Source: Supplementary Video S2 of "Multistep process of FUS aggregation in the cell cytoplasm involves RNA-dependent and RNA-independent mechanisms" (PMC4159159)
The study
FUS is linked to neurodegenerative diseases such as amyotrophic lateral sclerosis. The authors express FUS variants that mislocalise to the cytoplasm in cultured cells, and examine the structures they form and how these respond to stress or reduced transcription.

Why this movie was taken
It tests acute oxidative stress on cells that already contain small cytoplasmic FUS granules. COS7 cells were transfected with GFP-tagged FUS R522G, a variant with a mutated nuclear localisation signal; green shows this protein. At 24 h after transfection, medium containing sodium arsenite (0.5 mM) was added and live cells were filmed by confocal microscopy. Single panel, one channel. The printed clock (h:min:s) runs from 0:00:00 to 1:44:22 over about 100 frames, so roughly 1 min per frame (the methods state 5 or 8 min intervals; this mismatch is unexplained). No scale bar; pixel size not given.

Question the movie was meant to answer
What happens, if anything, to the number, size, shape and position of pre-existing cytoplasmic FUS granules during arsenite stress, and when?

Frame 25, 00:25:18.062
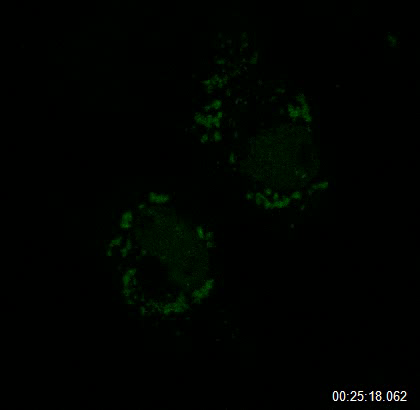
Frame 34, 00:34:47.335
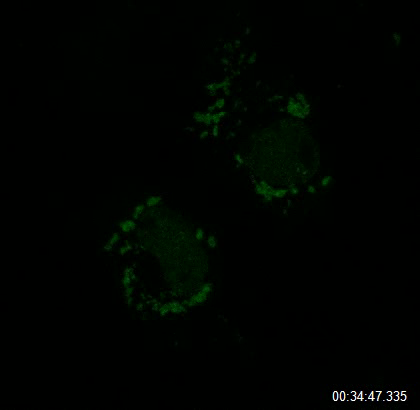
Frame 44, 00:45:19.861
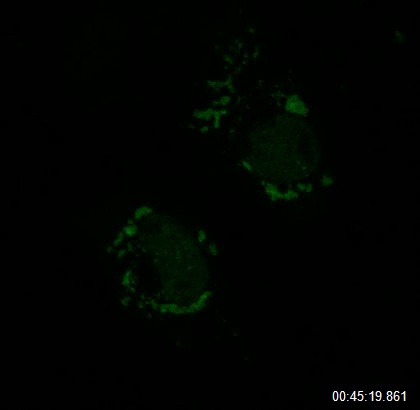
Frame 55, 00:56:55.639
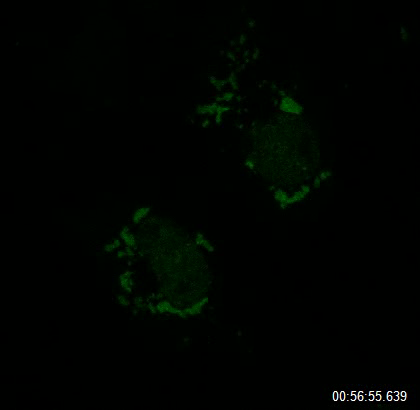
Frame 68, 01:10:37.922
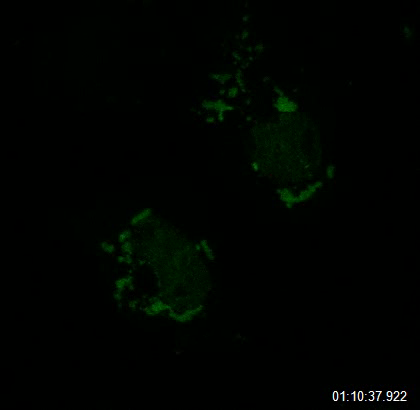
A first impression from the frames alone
Perinuclear FUS bodies of the upper cell move round the presumed nucleus in one common sense, as if carried by nuclear rotation. The notes treat each body's bending and turning as separate local events. After allowing by eye for the cell's slow drift up and to the right, the bodies share one pattern. The mass above the nucleus moves left along the upper edge while the nucleus drifts right. The left-edge granule slips down the edge although the nucleus moves up. The body below shifts right, and its outer end turns up the right side. All four fit a counter-clockwise circuit. The lone granule also changes from nearly upright to oblique, roughly following the edge as it slides. Nuclear rotation with attached FUS bodies is one inference; perinuclear cytoplasmic flow past a fixed nucleus is another. Nuclear rotation is known in cultured cells, and passive carriage could explain late reshaping without any change in FUS material. The lower cell does not show a simple rotation: its upper bar and the tip of its basal crescent both move left.

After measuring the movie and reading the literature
FUS clumps shift round the nucleus, not together
In one arsenite-stressed cell, three of four marked points on protein clumps around the nucleus shifted counter-clockwise, mostly before the nucleus itself turned by about 10 degrees, so a turning nucleus did not simply carry them.

The first reader saw FUS bodies circling the upper nucleus counter-clockwise, perhaps carried by nuclear rotation. The cause cannot be tested here: there is no cytoskeletal or envelope marker, no inhibitor and only one optical plane. What can be tested is whether bodies and nucleus turn together.

They do not. Three of four landmarks, in one cell, share the sense. Between frames 34 and 99 the mass above moved +32 degrees about the nuclear centre, the left granule +28, the tip of the lower body +16 and its outer end -10 (error 3-4 degrees). Optical flow gave the same signs. Three of four agreeing is likely by chance (0.625), although the turn of the four landmarks taken together exceeds 98.7% of random-direction trials. I chose those landmarks after seeing the movie.

The nucleus does turn the same way by about 10 degrees, but late. From frame 34 to 61 three landmarks moved 15-17 degrees while the nucleus netted 0 by registration and 2-3 by flow, after a transient 3-degree swing. From 61 to 99 it turned 8-10 degrees while the lower body moved slightly backwards. Much of the mass's late shift is the nucleus sliding right beneath it: a motionless mass would show +15 of its +17 degrees.

A rigid turn leaves a 10.5-pixel misfit. The lower body's left end retracts while its beads fuse into the hook, and distal bodies at upper left move the other way. I therefore favour local sliding and fusion plus nuclear drift, with a small late nuclear turn. Two results count against a neat version: the lower tip moves outward, so this is not simple contraction, and all four landmarks lie counter-clockwise of the stationary expectation over frames 34-99, so some swirl remains possible.

Elsewhere, the lower cell moves mostly clockwise. In Video S3, one of two measured cells shows nucleus and most granules turning together (+15; +5 to +16, one small sector -3); the other nucleus turned +11 with mixed granules. Video S1 was only viewed.

The paper shows these cells in Fig. 5A and describes clustering; the passages and legends read do not discuss rotation. The image of Fig. S6 could not be opened. The nearest opened paper reports microtubule-dependent perinuclear coalescence of arsenite granules. What is left is a one-cell measurement of slip between FUS bodies and nucleus: ordinary motion, useful mainly as a caution when reading late reshaping.

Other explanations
1. Bodies attached to and carried by a rotating nucleus. For: interior turns about +10 deg in the same sense; in 1 of 2 Video S3 cells nucleus and most granules turn alike. Against: frames 34-61 (bodies 15-17 deg, nucleus 0-3), spread of -10 to +32 deg, one opposite sign. As sole cause 0.05; as a late contributor to some bodies 0.3 (in 61-99 only the left granule, +10.9, matches the nucleus while moving in the image).
2. Coherent perinuclear cytoplasmic swirl past the nucleus. For: 3 of 4 move before the net nuclear turn; all 4 lie counter-clockwise of the lab-stationary expectation over 34-99 by 9 to 24 deg; turn exceeds random-direction null in 34-61. Against: four landmarks on three bodies, non-rigid, distal bodies do not join. 0.2.
3. Nuclear translation past stationary bodies only. For: late mass, outer end. Against: left granule and lower tip move about 25 px right. 0.05.
4. Whole-field rotation or codec artefact. Against: lower cell mostly moves clockwise; injected turns recovered. Frame differences peak about every 12 frames, probably key frames. Below 0.05. Nuclear tilt or focus change cannot be excluded in one plane.

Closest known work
Nearest opened: PMC3216988 (passages): in arsenite-stressed HeLa cells small granules coalesce near the nucleus, dependent on microtubules. Same: stress-driven perinuclear coalescence. Differs: G3BP granules; the passages read give no angular tracking and no nuclear reference. PMC4159159 (opened, same movie): clustering only. Abstracts only, not opened: PMC12582641 (stress-fibre contraction turns the keratocyte cell body), PMC4263375 (nuclear rotation in mouse spermatocytes). Nuclear rotation in cultured cells is established knowledge, though my searches did not return the classic papers. Left as new: only the measurement, in one cell, that FUS bodies shift relative to the nucleus before a net nuclear turn.

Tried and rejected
Threshold outlines of the nucleus failed where bodies touch it, so interior registration was used. Automatic lower-body centroid and outer end were rejected: the detached bead flips in and out of the segment and fusion shifts the centroid. The frame-37, radius-33 template gave late correlations of 0.5-0.6 and was not used. Lower-cell nuclear rotation changed size and sign with template centre and radius, so no number is claimed. First Video S3 body thresholds missed granules; fixed in a check. My first reading, contraction toward the nucleus, was dropped because the lower tip moves outward.

